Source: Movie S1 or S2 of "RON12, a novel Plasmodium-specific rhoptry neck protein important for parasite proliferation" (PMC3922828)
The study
The authors characterise RON12, a protein of the malaria parasite Plasmodium falciparum. They ask where it is in the parasite, when it is released around red blood cell invasion, and whether the parasite needs it.

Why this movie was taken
To follow RON12 in living parasites. P. falciparum 3D7 carries GFP fused to the C-terminus of its own RON12 (green). Mature schizonts were mixed with human red blood cells and filmed on a heated stage (100x objective). DIC (grey) and GFP epifluorescence are overlaid in one panel. Frames are about 3.9 s apart; in each, GFP was taken about 2.3 s after DIC, so moving objects may be offset. The clock gives the DIC time after schizont rupture, 0 to about 49 s. GFP brightness and contrast were adjusted by hand for bleaching, and gamma was changed after frame 10, so intensities are not comparable over time. The paper does not explain the white arrow. Scale bar 2 µm.

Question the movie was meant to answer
Where is the RON12-GFP signal in merozoites, and does it change, and when, as they interact with red blood cells?

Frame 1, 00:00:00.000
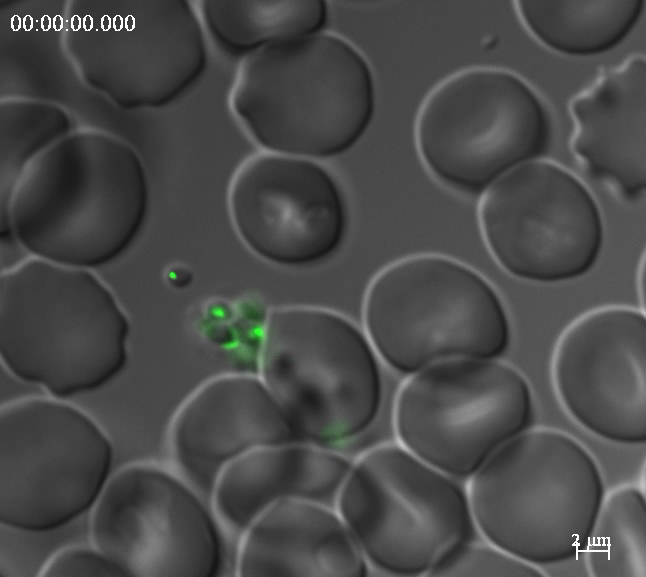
A malaria schizont has just burst, and its merozoites now have to find red blood cells while they are still able to invade, which other work puts at minutes. Each merozoite is a polarised cell about 1.5 µm long, with secretory organelles, the rhoptries and micronemes, packed at its apical end. In other studies, a merozoite first attaches loosely, then turns its apex to the host and discharges these organelles. It forms a tight junction and pulls itself in by actomyosin, often within half a minute of contact (PMC4344246), sealing itself inside a vacuole. RON12's name places it in the rhoptry neck, so the GFP fusion can test whether the protein stays stored at the apex during contact or leaves it at entry.

Here most in-focus merozoites are still clumped against one red cell, and one has already drifted free. That free merozoite carries RON12-GFP as a single compact spot at one end, as expected for protein stored in an apical organelle, although the lag between channels makes its exact position uncertain. Several clustered merozoites also have tight foci; the haze around them is probably parasites out of focus. Blurred dark bodies over the contacted red cell are probably more merozoites above or below it, and fainter RON12 at its far edge may be another. No entry is evident yet, and the distant spiky red cell has no visible parasite contact.

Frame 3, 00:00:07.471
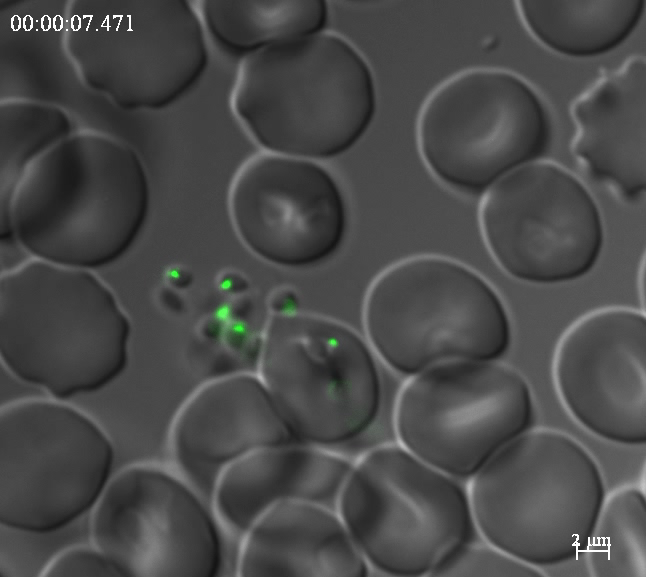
The merozoites are dispersing, which puts more of them in reach of host membrane. The clump loosens mostly in the last few seconds, and one parasite now sits at the upper edge of the neighbouring red cell. Its RON12-GFP is blurred but lies on the host-facing side, so its apex may already point at the membrane; one frame cannot show whether it is attached.

Another merozoite probably lies above or below the same red cell. A RON12 focus appeared over that cell and has shifted only about half a micrometre since, suggesting contact. A new crease beside it could be host deformation, which in other studies precedes entry, or simply the parasite's outline. The dark bodies and haze over this cell have shifted too, as expected of several loose merozoites overlapping it.

In-focus merozoites, including the nearly stationary free one, keep compact foci, so RON12 still looks stored, with no entry evident. A dark body beside the free one lacks visible signal, perhaps because its apex is out of focus.

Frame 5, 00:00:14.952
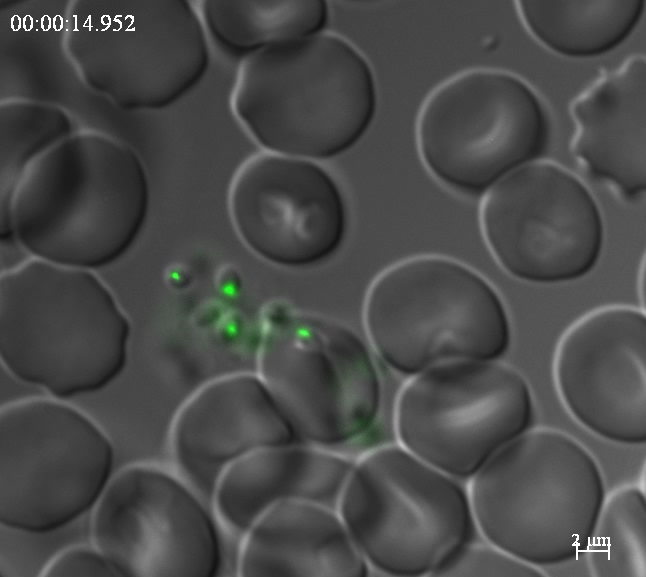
The contacted red cell is now buckling, probably as the merozoite on its surface pulls at the membrane. By this frame a broad fold runs from beside that parasite's RON12 focus down much of the host, while neighbouring red cells keep their shape. This strengthens the earlier reading of the crease as host deformation, though the parasite's outline may have contributed. In other studies, parasite ligands binding host receptors, together with the actomyosin motor, drive such deformation before junction formation. Tilting of the red cell could contribute.

The focus has moved nearly 2 µm across the host, toward the side where the clump is dispersing and mostly in the last interval, so any attachment is not yet fixed in place. It remains compact, with no sign of RON12 release or entry.

The upper-edge merozoite's signal has become diffuse, but a clustered focus blurred and a compact one returned nearby, so defocus or tumbling is likelier than secretion. Another hazy, RON12-positive body, probably a merozoite, now lies at the host's far edge.

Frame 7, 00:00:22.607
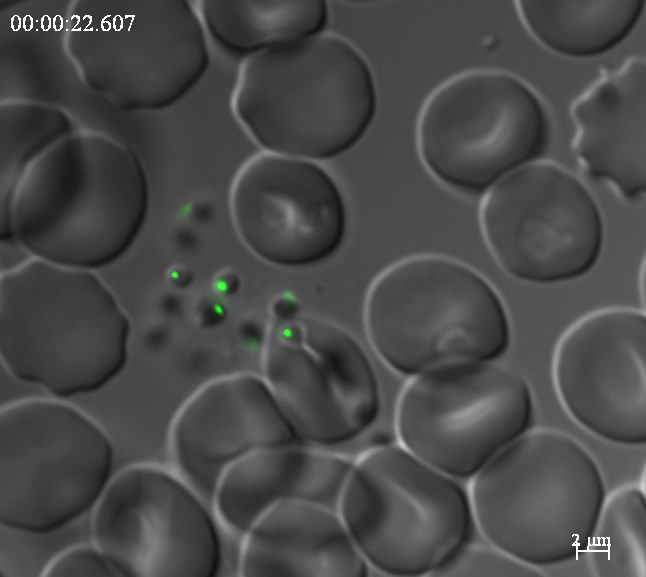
The contacted red cell is now deforming more strongly around one merozoite, as expected when a parasite engages the membrane before entry. The broad fold has sharpened into a narrow crease running from the parasite's small rounded body. The merozoite's RON12 focus slid about 1 µm further along the host, then stayed nearly still for the last four seconds, so attachment may be firming. The focus lies on the side of the body away from the crease, so the apex does not visibly point into the fold, although it could be tilted toward the membrane. RON12 remains compact, and entry is not evident.

The dark patch beside the crease looks like a hollow, but faint RON12 lay next to it four seconds ago, so it may be another merozoite out of focus on the same cell.

The upper-edge merozoite's signal now faces away from the host, weakening the earlier idea of apical contact and suggesting that it is tumbling. Elsewhere the clump has separated into individual parasites, and one focus blurred and became compact again, which fits defocus rather than secretion. The far-edge haze has vanished while a dark body remains there; contrast adjustment or defocus could explain its missing signal.

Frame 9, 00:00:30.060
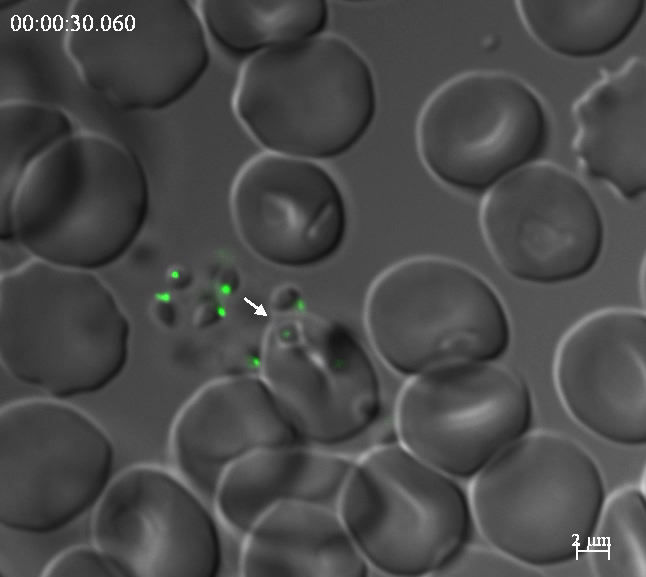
The merozoite on the deformed red cell may now be moving from attachment toward entry, and its RON12 shows a clear local change. Its focus has stayed in place for over ten seconds but dimmed at least fourfold on the display, while the sharp foci of free merozoites stayed bright, so bleaching or contrast adjustment does not explain the loss. The RON12 that remains is still compact and now lies near the centre of the body. This fits partial release, but also an apex tilting out of focus, perhaps toward the membrane. A crisp rim still outlines the parasite, perhaps an indented host membrane, while the crease persists; internalisation is not established. The haze that briefly appeared below it coincided with a separate blurred dark body, so it was probably another merozoite rather than secreted protein.

The upper-edge merozoite has turned so that its RON12 swings from the far side toward the host, which fits reorientation, although tumbling remains possible. A further merozoite has reached the host's near side, where its RON12 sharpened from haze to a bright focus beside the membrane, and a free one did the same away from any host. Both show how easily defocus mimics RON12 loss.

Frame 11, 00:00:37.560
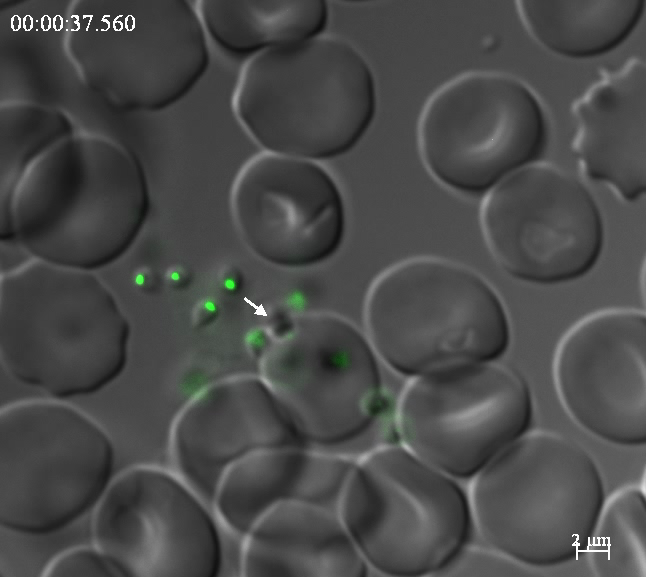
The engaged merozoite is probably entering. A RON12-poor body about 1.7 µm long now lies across the host's rim in a pocket of membrane open to the outside. A small, faint RON12 spot sits at its deep end, where an entering parasite's apex would be, and within about a quarter micrometre of where the engaged merozoite's focus has been. The upper-edge merozoite's signal lies over 1.5 µm away, so it is less likely to be this body, though an overlapping parasite could still mislead.

The host has relaxed: the crease lasted through the first half of the interval, then vanished within about four seconds. In other studies deformation ends before entry (PMC4344246), but it can also end after a failed attempt. RON12 first spread faintly within the parasite's rim, then appeared as the small spot; that spread was brief and could be defocus, but the dimming has lasted while free merozoites stayed bright, favouring release.

The haze deeper in the host belongs to another out-of-focus parasite, already beside the engaged one earlier. The dark patch near the former crease persists with RON12 over it, so it too is probably a merozoite. The near-side merozoite touches the host yet keeps strong RON12, so contact alone does not empty the store. RON12 is visible again at the far edge; the gamma change makes weak signals easier to see.

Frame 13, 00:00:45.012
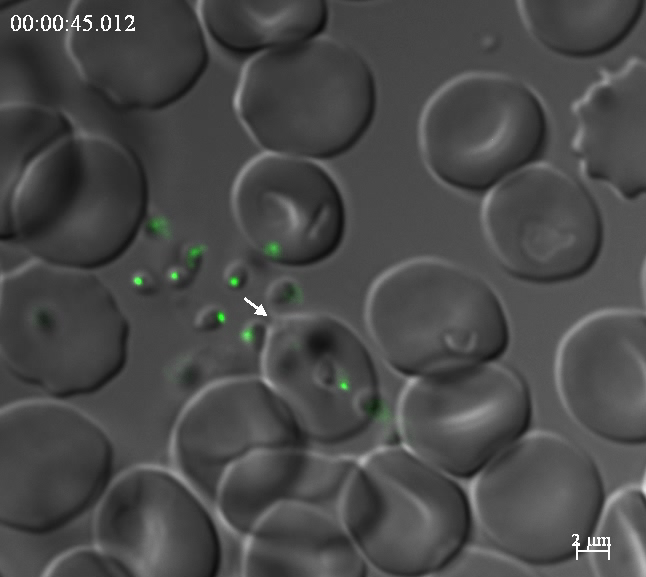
The engaged merozoite has probably gone in. Its body at the host's rim shrank within four seconds to an oval about 0.9 µm long just inside the membrane, and is now gone, leaving the membrane drawn into a corner. In the study's companion movie, a merozoite entering in side view leaves the same shrinking oval, with a faint RON12 spot beneath it. Here a very faint spot lies about 1.6 µm inside the host in this frame only, too weak to place RON12 in a vacuole. The eleven seconds since the crease was last seen suit the 10–11 s of internalisation measured elsewhere (PMC4344246). Descent out of focus or detachment remains possible.

The upper-edge merozoite reappears as a separate body with its own RON12, and the near-side one still keeps a bright focus against the host. Over the host a crisp merozoite has appeared beside a second, still blurred dark body. Its RON12 shifted over a micrometre while its body scarcely moved, so it is probably turning, on the surface. The host shows no spikes, but these usually start about 30 s or more after entry (PMC4344246), so their absence says little. Free merozoites still hold RON12 compactly, more have drifted into view, and RON12 haze now overlies the red cell above.

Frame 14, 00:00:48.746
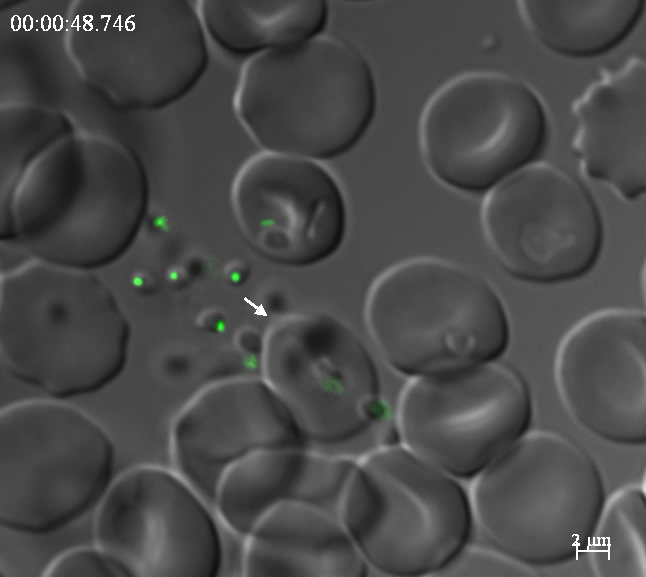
The contacted red cell has relaxed again, as expected if the engaged merozoite is now inside, though the frame does not prove it. The drawn-in corner has softened, and neither a parasite profile nor RON12 can be seen at the entry site; detachment or descent out of focus would look similar. A blurred dark body deeper in the host is not evidence of entry, because it was there before the merozoite sank at the rim. The upper-edge merozoite has become a dark body just outside, with no visible RON12, showing again that defocus can mimic discharge.

The merozoite overlying this host has stayed in place, so it may now be attached. Its RON12 changed from a compact focus to a broad, weak patch as its body lost its crisp outline, so tilting or defocus is at least as likely as secretion. The near-side merozoite has swung its RON12 about 1.6 µm along the membrane, so it is still turning rather than fixed by its apex. On the red cell above, a hazy RON12 signal has given way to a sharper body with a streaked focus nearby, probably a merozoite moving over the surface; that host's folds were already present.

Several free merozoites still store RON12 compactly. The movie ends with one entry and RON12 loss probable, but no RON12 visible inside a host, and too early for spikes.

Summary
Newly released merozoites must find, deform and enter red cells while RON12 waits in an apical store. At 0 s most parasites were clumped against one red cell, with RON12-GFP in compact spots at one end of in-focus bodies. The clump dispersed by about 23 s. From 7 to 19 s one merozoite's focus slid about 3 µm over this host, then stopped. The host buckled by 15 s and creased sharply by 23 s, probably because the parasite pulled at its membrane through surface ligands and its motor, as known from other work.

By 30 s the stationary parasite's RON12 had dimmed at least fourfold on the display. The crease vanished between 34 and 37.6 s, when a body lay in a pocket of the host's rim with faint RON12 at its deep end. It shrank to a small oval just inside the rim at 41 s and was gone by 45 s. This probably was entry: a merozoite entering in the companion movie shows the same sequence, and other work times internalisation at 10–11 s (PMC4344246). Descent out of focus or detachment is not excluded. No host newly grew spikes, but these usually follow entry by about 30 s or more, beyond this movie.

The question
The movie answers this partly. Localisation before invasion is clear: free merozoites carry RON12-GFP as one compact spot at one end, from 0 to 48.7 s, consistent with an apical store. Contact alone does not empty it: the engaged parasite still had a bright focus at 15 and 23 s, and another merozoite held strong RON12 against the host's near side from 30 to 48.7 s. The engaged parasite's signal fell between about 23 and 30 s, during strong deformation, and stayed low at the rim, while free neighbours stayed bright, so bleaching or display changes do not explain it. Release around the start of entry is the reading I favour. Tilt or defocus remains possible, though in the companion movie the focus also dims during entry seen from the side. A wider signal at 34 s was brief. A very faint spot inside the host at 45 s, absent at 48.7 s, does not establish transfer into a vacuole.

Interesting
1. The engaged merozoite slid along the host before stopping, with its RON12 focus on the side away from the crease. This could be active surface motility before the apex engages (moderate to low confidence; rolling or drift could do it). Faster three-dimensional imaging with an actin inhibitor such as cytochalasin D would test it.

2. RON12 dimmed before the crease vanished. In other work a calcium signal taken to mark rhoptry discharge starts near the end of deformation, about 3.5 s before entry (PMC4344246), so RON12 loss may begin in that window (low confidence, one event). Many invasions imaged with RON12-GFP and a calcium or membrane dye, with blocking of the AMA1–RON2 interaction, would show whether the timing holds.

3. The red cell just beside the host developed a small curved feature near its lower edge, faint from 7 s, an arch at 19–30 s and a cup from 34 s, with no visible RON12. A similar feature in the cell above turned from round to rod-like between 15 and 26 s. These could be flat young parasites turning inside already infected cells, membrane dimples or RON12-depleted parasites (very low confidence). A DNA dye and longer filming would distinguish these.

